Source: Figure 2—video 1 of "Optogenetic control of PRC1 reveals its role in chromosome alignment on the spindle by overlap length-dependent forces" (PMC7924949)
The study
PRC1 crosslinks antiparallel microtubules in bridging fibers, the bundles that link sister kinetochore fibers in the metaphase spindle. The authors built a light-controlled tool to change where PRC1 is within minutes, and test what PRC1 does in metaphase.

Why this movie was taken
It follows kinetochores in one live metaphase U2OS cell while the tool is switched on. CENP-A-GFP (cyan) marks kinetochores. Opto-PRC1 (magenta) is PRC1 fused to tgRFPt and SspB; in these experiments it replaces endogenous PRC1, depleted by siRNA. iLID-CAAX, not visible, sits at the cell membrane and is designed to bind SspB under blue light, drawing opto-PRC1 off the spindle. Single panel. The label at upper right reads Dark before blue light and Light during exposure. Clock in min:s, from 00:00 to 19:50, about 10 s between distinct frames. Scale bar 2 µm.

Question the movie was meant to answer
Does the arrangement of kinetochores on the metaphase spindle depend on PRC1 being there, and if so, how?

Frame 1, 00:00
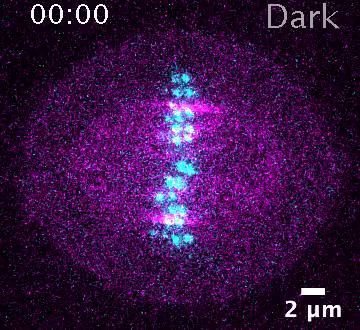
This human cell is holding its chromosomes in metaphase, with each sister kinetochore pair pulled toward opposite poles by kinetochore fibers while a bridging fiber links the two sister fibers across the gap. From other work, PRC1 crosslinks the antiparallel microtubules where the two halves of a bridging fiber overlap, and motors there slide them apart. Kinetochores are thought to centre through a balance of length-dependent pulling, polar ejection forces on chromosome arms, and probably coupling to these bridges. Blue light should make membrane-anchored iLID capture opto-PRC1, testing within minutes whether an already aligned plate still needs it.

In the dark the plate is well formed: CENP-A marks kinetochores in a narrow band across the cell's middle, and many resolve as two sister spots just under 1 µm apart along the spindle axis, as expected for bioriented pairs under tension. A few sit slightly off centre, which is normal scatter. Opto-PRC1 is concentrated in two bright streaks, one in each half of the plate, that run about 4–5 µm along the spindle axis, with several weaker ones between them, consistent with overlap zones of bridging fibers. A diffuse pool fills the cytoplasm but is denser over the spindle, so part of it may be loosely bound to spindle microtubules. The cell edge shows no clear enrichment, so the membrane trap appears unengaged.

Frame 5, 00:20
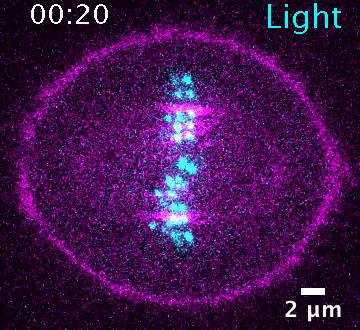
Blue light has switched iLID on, and the membrane is now capturing opto-PRC1, starting with molecules not firmly held on bridging fibers. A continuous opto-PRC1 rim appears around the cell by 00:10 and is stronger at 00:20, while the diffuse signal over the spindle thins slightly. Loss from the spindle region as the rim gains argues for transfer rather than simple bleaching. The speed fits diffusion: a soluble protein can probably cross the roughly 10 µm to the membrane in seconds to tens of seconds.

The bridging fibers still hold PRC1, since both bright streaks through the plate remain distinct. The membrane does not pull PRC1 off directly; it traps molecules after they unbind and lowers the free pool available to rebind. In RPE1 metaphase spindles PRC1 recovers from bleaching with a time of about 6 s, but only about half of it exchanges (PMC8500333), so spindle loss should lag the rim and may be drawn out by a slowly exchanging fraction.

Kinetochores remain in a narrow band with many sister pairs still resolved, and their small shifts are within normal scatter. Alignment has not yet been tested without PRC1.

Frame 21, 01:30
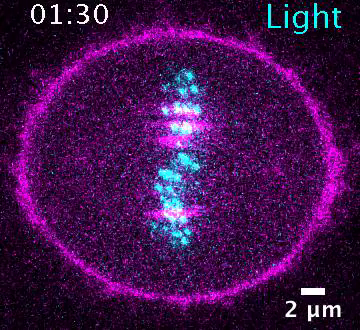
The membrane keeps accumulating opto-PRC1, while the bridging fibers have given up little of it. Between 00:20 and 01:30 the opto-PRC1 rim brightens around the whole cell and the diffuse pool over the two spindle halves thins further, while the cytoplasm next to the membrane hardly changes. Streak signal is down only about a tenth. Opto-PRC1 still marks one clear overlap in one half of the plate and about three closely spaced ones in the other, where a single streak dominated before. These are probably neighbouring bundles shifting into the focal plane rather than new bridges, so the brightness of a single streak is a poor measure of loss.

This persistence is longer than the exchange time of about 6 s measured for PRC1 in RPE1 metaphase (PMC8500333). Probably much of the bound PRC1 exchanges slowly, or each molecule grips two filaments and rebinds before escaping to the membrane.

Sister kinetochores shift and some pairs change tilt, but CENP-A still forms a band of similar width, with no directional drift toward either pole. With the bridges still carrying PRC1, this does not yet show that alignment is independent of it.

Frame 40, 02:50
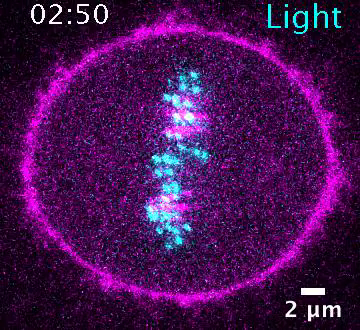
The bridging fibers are now losing PRC1, showing that bound molecules are unbinding and not being fully replaced. Between 01:30 and 02:50 total streak signal falls to about 70% of its starting level. The loss is uneven: in the half that carried three opto-PRC1 streaks, they merge to two shorter, weaker ones, whereas the single streak of the other half resolves into two close neighbours with little total loss. The membrane rim changes little, so capture there is probably near a plateau. Overlaps may differ in how fast they release PRC1, but bundles drifting through focus could add to the difference.

The plate is becoming slightly uneven. A kinetochore pair near its middle moves out toward one pole by roughly three-quarters of a micrometre, with back-and-forth steps, while a cluster in the single-streak half shifts toward the other. Part of this is the whole plate tilting. Because that cluster lies where bridges still hold PRC1, local depletion does not simply predict which kinetochores move. The shifts are still close to normal metaphase oscillation, so a PRC1 effect is only suggested.

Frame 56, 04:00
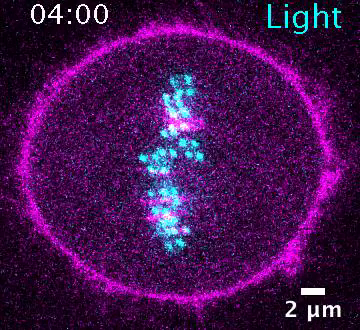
The bridging fibers keep losing PRC1, and kinetochores are losing uniform centring locally, mostly in the middle of the plate. Streak signal is now about half its starting level. In the half that lost PRC1 first, two neighbouring opto-PRC1 streaks merge into one wedge by 04:00. The other half shows three thinner, parallel streaks, probably separate bridges now resolved in focus.

In the plate's middle, two probable sister pairs sit side by side, both displaced toward the same pole from 03:40 onward. Their sisters remain about 1 µm apart, so they are probably still bioriented and moving as units rather than detaching. Nearby kinetochores lie toward the opposite pole, one protruding about 2.5 µm from the plate's centre at 04:00, which makes the plate ragged there. A faint opto-PRC1 streak appears beside these protruding kinetochores, so overlaps in the middle are weak but not wholly empty.

The cluster in the single-streak half moved further out until about 03:20, then returned, so its earlier shift looks like oscillation. Sustained offset of the central pairs is better evidence of weakened centring, but still only suggestive after less than a minute.

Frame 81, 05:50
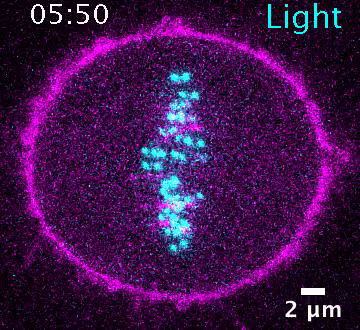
Several pairs in the middle of the plate now stay off-centre for minutes, which strengthens the case that centring has weakened. The two pairs displaced at 04:00 hold their offset until about 05:30, when one dims, probably leaving focus. On the opposite side, the protruding kinetochore reaches about 3 µm from the plate's centre by 04:30, then comes back by nearly 1 µm, so large excursions are still partly reversed. A neighbouring pair joins it by about 05:10, and both pairs lie about 2 µm off-centre at 05:50. Resolved sisters are still about 1 µm apart, so whole pairs are probably displaced under tension.

The bridging fibers continue to lose PRC1, to about 30% of the starting signal: in one half the main opto-PRC1 wedge shrinks to a weak remnant, while the other keeps three thin, fading streaks. The faint streak beside the protruding pairs persists and is offset toward the same pole, so overlaps there may themselves be off-centre.

Fewer PRC1 crosslinks probably weaken coupling between sister fibers, so pulling imbalances are corrected less well. The outer plate stays fairly narrow, so the effect remains local.

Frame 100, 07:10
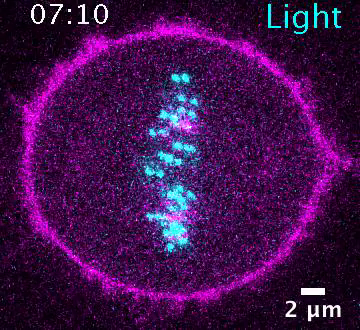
Kinetochores in the middle of the plate still scatter, but which ones lie off-centre is changing, so centring appears loosened rather than lost. The pair protruding toward one pole at 05:50 drifts back by nearly 1 µm, mostly between 06:10 and 07:10. One pair on the opposite side stays offset by more than 1.5 µm, while its neighbour's outer spot fades and the remaining spots lie nearer the centre. A nearby pair meanwhile shifts poleward by almost 1 µm, and a CENP-A signal juts out in the other half by 07:10. The outermost pair at one end barely moves, so whole-plate drift cannot explain these shifts.

Bridging fibers lose opto-PRC1 more slowly now, from about 30% to 24% of the starting signal, and what remains gathers into compact patches. One sharpens around 06:30, probably by moving through focus, while the faint streak beside the displaced pairs fades almost to background. The residual crosslinks, along with length-dependent pulling and polar ejection, could still return some pairs. Resolved sisters remain about 1 µm apart, so tension probably persists.

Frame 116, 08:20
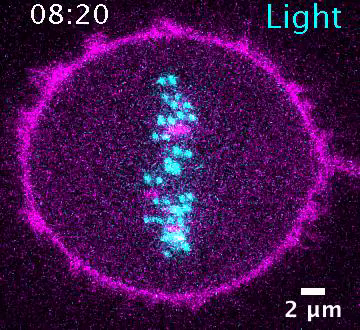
Kinetochore scatter now reaches the end of the plate, so the loosened centring is no longer confined to the middle. The outermost sister pair, which had barely moved before, drifts about 1 µm toward one pole, mostly after 07:30. Pairs in the middle and at the opposite end shift much less, so plate tilt or cell drift probably explains only part of this.

The pair displaced by over 1.5 µm holds its place, and the protruding CENP-A signal near it stays out. From about 07:30 a faint opto-PRC1 patch appears beside them, offset toward the same pole. This second off-centre overlap supports the idea that bridges and kinetochores are displaced together, though the movie cannot show which leads.

Another opto-PRC1 streak sharpens, probably by entering focus, so spindle depletion remains incomplete. A central pair merges into one blob by 07:40 and stays so; lower tension, tilting or overlapping pairs could each explain that. Other sisters remain about 1 µm apart, so attachments probably persist.

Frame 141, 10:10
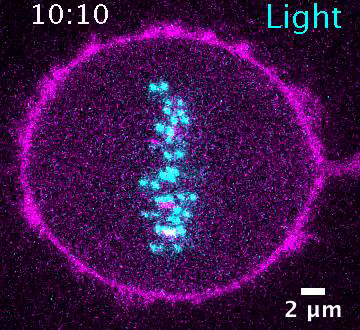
The metaphase plate stays loosely organised, with neighbouring kinetochore pairs balanced at different positions between the poles. The outermost pair moves a further 0.7 µm toward one pole; its neighbours shift less, so its offset from them grows. The long-displaced pair stays 1.5–2 µm off-centre. A second pair appears beside it at 08:50, about equally far out, and is no longer visible by 09:30, so it probably passed through focus and the two could be confused. Other pairs lie toward the opposite pole. Scatter in both directions argues against simple plate drift, although part of the plate does shift together.

Bridging fibers lose opto-PRC1 unevenly, to about 12% of the starting signal. The prominent streak breaks into weaker patches from about 08:50, leaving a small off-centre remnant, while a compact patch in the other half persists and another appears by 09:30, perhaps through focus. The faint offset patch noted at 08:20 soon disappears, weakening the case that bridges and kinetochores shift together.

The central merged signal separates into two neighbouring pairs around 09:10–09:50 before clustering again, favouring overlapping or tilting pairs over sustained tension loss. Many other sisters remain resolved, so bioriented attachment probably continues.

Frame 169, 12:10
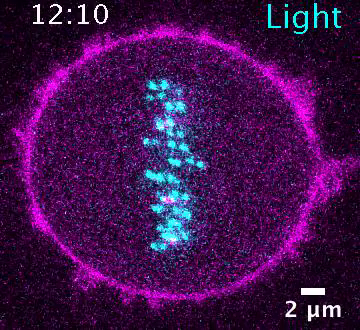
Neighbouring sister pairs are now balanced far apart along the spindle, showing that centring fails pair by pair. Beside the long-displaced pair, another is offset about 2 µm toward the opposite pole. One of its kinetochores appears faintly at 10:30 and its probable sister by 11:30. They hold roughly that offset, so the pair probably entered focus already displaced. By 12:10 these two pairs lie about 3.5 µm apart along the spindle axis but only about 1 µm apart across it, which plate tilt or drift cannot explain. The long-displaced pair first swings about half a micrometre further out by 11:10, then comes back by about 1 µm, mostly after 11:30, so some restoring force persists.

Bridging fibers keep residual opto-PRC1, about 6% of the starting signal. Most of it lies in two compact patches in the half that began with a single streak: one persists, while the other weakens. The small off-centre remnant in the opposite half fades after 11:10, as a faint CENP-A pair appears at the same place and stays offset toward that pole. This partly revives the idea that bridges and kinetochores are displaced together. Resolved sisters suggest bioriented attachment continues.

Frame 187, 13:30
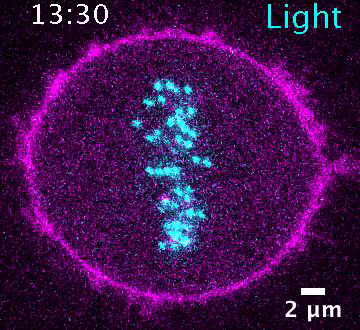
The spindle's loosened centring now shows along much of the plate, as neighbouring sister pairs part rather than the plate moving as a block. In the half that had stayed tighter, one pair hardly moves toward its pole while the pair beside it shifts about 0.8 µm the other way, widening their offset from roughly 1.7 to 2.6 µm. A pair in the opposite half moves more than 1 µm toward that same pole. The whole middle drifts about half a micrometre that way too, which explains part of this but not the divergence. The two opposed pairs now lie nearly 4 µm apart along the axis. A lone CENP-A spot about 3 µm off the plate, first seen at 13:20, probably just entered focus.

Bridging fibers lose more opto-PRC1, to a few percent of the starting signal: the compact patch near the plate's end dims by 12:30 and then only flickers faintly, and the brightest shrinks to a small off-centre dot. Sisters in the displaced pairs remain about 1 µm apart, so pulling from both poles probably continues without effective centring.

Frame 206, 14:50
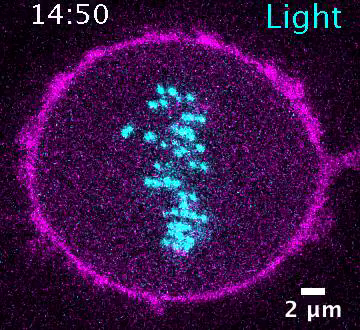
Kinetochore centring keeps failing one pair at a time, and an outlying kinetochore now drifts poleward. The lone CENP-A signal noted at 13:30 stays, brightens into a larger, slightly two-lobed spot by about 14:20, and moves roughly 1 µm further toward its pole, ending a little over 4 µm from the plate's middle. Brightening supports entry into focus, perhaps of both overlapping sisters, so its tension and attachment cannot be judged. In the same half, a resolved pair shifts about 0.8 µm toward the opposite pole, mostly between 13:40 and 14:10, so plate drift cannot explain the growing spread.

The two strongly opposed pairs largely keep their positions along the spindle, suggesting that each has settled at its own force balance.

The compact off-centre opto-PRC1 dot is lost by about 13:50, leaving a weak patch at the plate's end and perhaps a diffuse one beside the shifted pair. Depleted bridges probably no longer correct pulling imbalances well, while the many resolved sisters suggest that biorientation persists.

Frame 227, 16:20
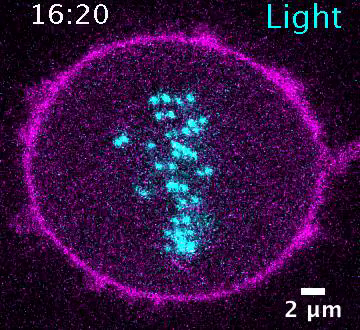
The bridging fibers now carry little detectable PRC1, about 1% of the starting streak signal, and the spindle keeps its chromosomes in metaphase without gathering them into an even plate. The weak opto-PRC1 patch at the plate's end fades almost to background, while the membrane rim persists. Kinetochore scatter along the spindle is now at its widest so far, about 1.7 µm against 0.9–1.0 µm at the start, partly because of one outlier.

That outlying kinetochore holds its place, creeping at most a few tenths of a micrometre poleward, and from about 15:20 resolves into two close lobes. They are probably sisters, about 0.5–0.7 µm apart against about 0.9 µm in many other pairs. That could mean lower tension or a tilted pair.

In the plate's middle, a sister pair separates from its neighbour, their gap growing from roughly 1.7 to 3 µm, while it dims from 15:40 as it probably leaves focus. A nearby pair shifts about 0.5 µm toward the opposite pole, so drift cannot explain both. The far end looks narrower instead, though spots leaving focus may contribute, so disorder remains local. Sisters stay paired, so this is misalignment, not anaphase.

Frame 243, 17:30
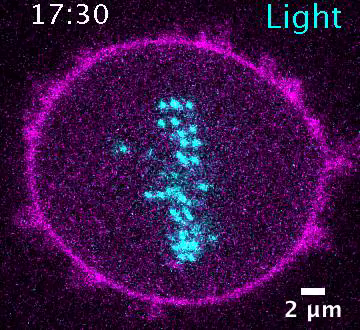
Without detectable PRC1 on most bridges, the spindle can still draw some displaced kinetochores back, so centring looks weak rather than absent. The sister pair that had dimmed in the plate's middle returns to focus as two spots about 1 µm apart and closes its gap to its neighbours from roughly 2.9 to 1.8 µm, with a clear step after 17:10. A pair displaced toward the opposite pole moves inward by about 0.5 µm. In the half near the outlier, two neighbouring pairs gradually reduce their offset from 2.7 to 1.6 µm. These returns weaken my suggestion that displaced pairs had settled into stable balances; wide, slow wandering fits better. Polar ejection and length-dependent pulling probably supply the remaining restoring force.

Recovery is partial. The outlier stays about 5 µm from the plate while its lobes merge and dim, probably by leaving focus. A central pair also fades, which exaggerates the tightening. Only a trace of opto-PRC1 remains at the plate's far end.

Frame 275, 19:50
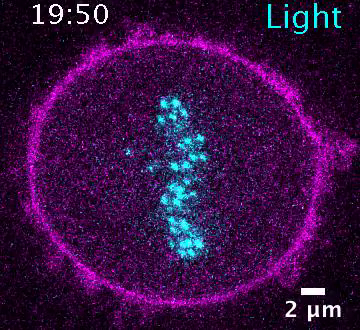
Centring stays loose and reversible to the end of the movie, with one displaced pair returning while others part. The middle pair protruding toward the outlier's pole moves back by roughly 1.2 µm, mostly from 17:50 to 18:40. Two neighbouring pairs, nearly level at 17:30, separate in opposite directions to about 1.5 µm apart along the spindle, mostly by 18:40, each keeping sisters about 0.9 µm apart. Pulling on both sisters therefore probably continues. From about 19:00 another kinetochore shows roughly 2.5 µm off the plate on the outlier's side, so large displacement has not ended.

Even so, scatter along the spindle falls from about 1.5 to 1.2 µm, though the bridges regain no PRC1. Part of this is loss from focus: an opposed pair fades, and the outlier disappears by 18:20. A small CENP-A spot near the outlier's former position at 19:40–19:50 may be its return to focus, so rescue is not shown.

The bridges lose their last clear trace of opto-PRC1 while the membrane retains it. Together, the sequence suggests that PRC1 limits how far bioriented pairs wander, probably by coupling them through bridging fibers, while other forces prevent complete dispersal. One cell without an unperturbed time control cannot prove this.

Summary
In metaphase, kinetochore fibers pull sister kinetochores toward opposite poles, while PRC1-crosslinked bridging fibers link the sister fibers. At 00:00 CENP-A marks a fairly narrow plate, and opto-PRC1 lies on overlap streaks and in a diffuse pool that is denser over the spindle. Blue light lets the membrane capture free opto-PRC1: a rim appears by 00:10 and strengthens through 01:30. The bridges empty more slowly: about 70% of the streak signal remains at 02:50, half at 04:00, a quarter at 07:10, a tenth at 10:10 and about 1% at 16:20. The rim stays strong throughout, so bleaching alone does not explain the loss.

Centring loosens as the bridges empty. Central pairs shift in opposite directions by 04:00, scatter reaches the plate's end by 08:20, and two neighbouring pairs lie about 3.5 µm apart along the spindle at 12:10. An outlier sits over 4 µm from the plate's middle at 14:50. Kinetochore scatter along the axis rises from 0.9–1.0 µm in the first two minutes to about 1.2 µm at 04:00–12:00 and 1.7 µm near 16:00, then falls to about 1.2 µm at 19:50 as some pairs return and others leave focus. Sisters stay about 0.8–0.95 µm apart throughout and none segregate, so bioriented attachment probably persists and other forces still restrain the chromosomes.

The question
The movie partly answers it. Even alignment appears to depend on PRC1: the narrow plate at 00:00 becomes ragged at 04:00 and widely scattered at 12:10–16:20 as opto-PRC1 leaves the spindle. Neighbouring pairs moving oppositely rule out simple plate drift. PRC1 probably limits how far pairs wander by coupling sister fibers through bridges. In other work, bridging-fiber sliding is proposed to centre kinetochores by making the longer kinetochore fiber flux faster (PMC9364240), a mechanism that loss of crosslinks could weaken. Off-centre opto-PRC1 near displaced pairs (04:00–05:50, 08:20, 11:10) suggests that overlaps shift with kinetochores, but overlap length and forces were not measured. Partial returns at 17:30–19:50, with no PRC1 back on the bridges, show that other forces contribute. In RPE1 cells, long-term PRC1 siRNA did not increase kinetochore distance from the equator (PMC9364240), so the effect may depend on acute loss or on the cell type. One cell in one plane, without a light-only control or recovery in the dark, cannot prove causation.

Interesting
1. Bridging fibers release PRC1 unevenly. The half that showed three streaks at 01:30 loses more than 80% of its signal by 07:10, while the half with one streak loses about a third and keeps the last compact patches, until after 13:00. PRC1 in RPE1 metaphase recovers from bleaching in about 6 s, with about half exchanging (PMC8500333), so loss over minutes suggests a slow fraction or rebinding. Confidence is moderate to low, because bundles move through focus. Fast volumetric imaging with FRAP on individual bridges would test it.

2. Neighbouring sister pairs wander oppositely, and some return after minutes (07:10, 17:30, 19:50). In PtK2 cells sister fibers are tightly coupled but neighbours only weakly, and local reinforcement near chromosomes needs PRC1 (PMC7117910), so loss of each pair's own centring is more likely than loss of coupling between neighbours. The divergence is clear; the cause is a guess. Three-dimensional tracking of neighbour correlations before, during and after light, with Kif18A or chromokinesin depletion, could separate the forces.

3. A membrane extension carrying opto-PRC1 projects from the cell on one polar side (08:20, 14:50), roughly along the spindle axis, and looks blunter at 19:50. It may be a retraction fiber, which in other cells helps orient the spindle, or contact with a neighbour. Its presence is clear; its identity is uncertain. A membrane and adhesion marker, plus laser cutting, would test this.

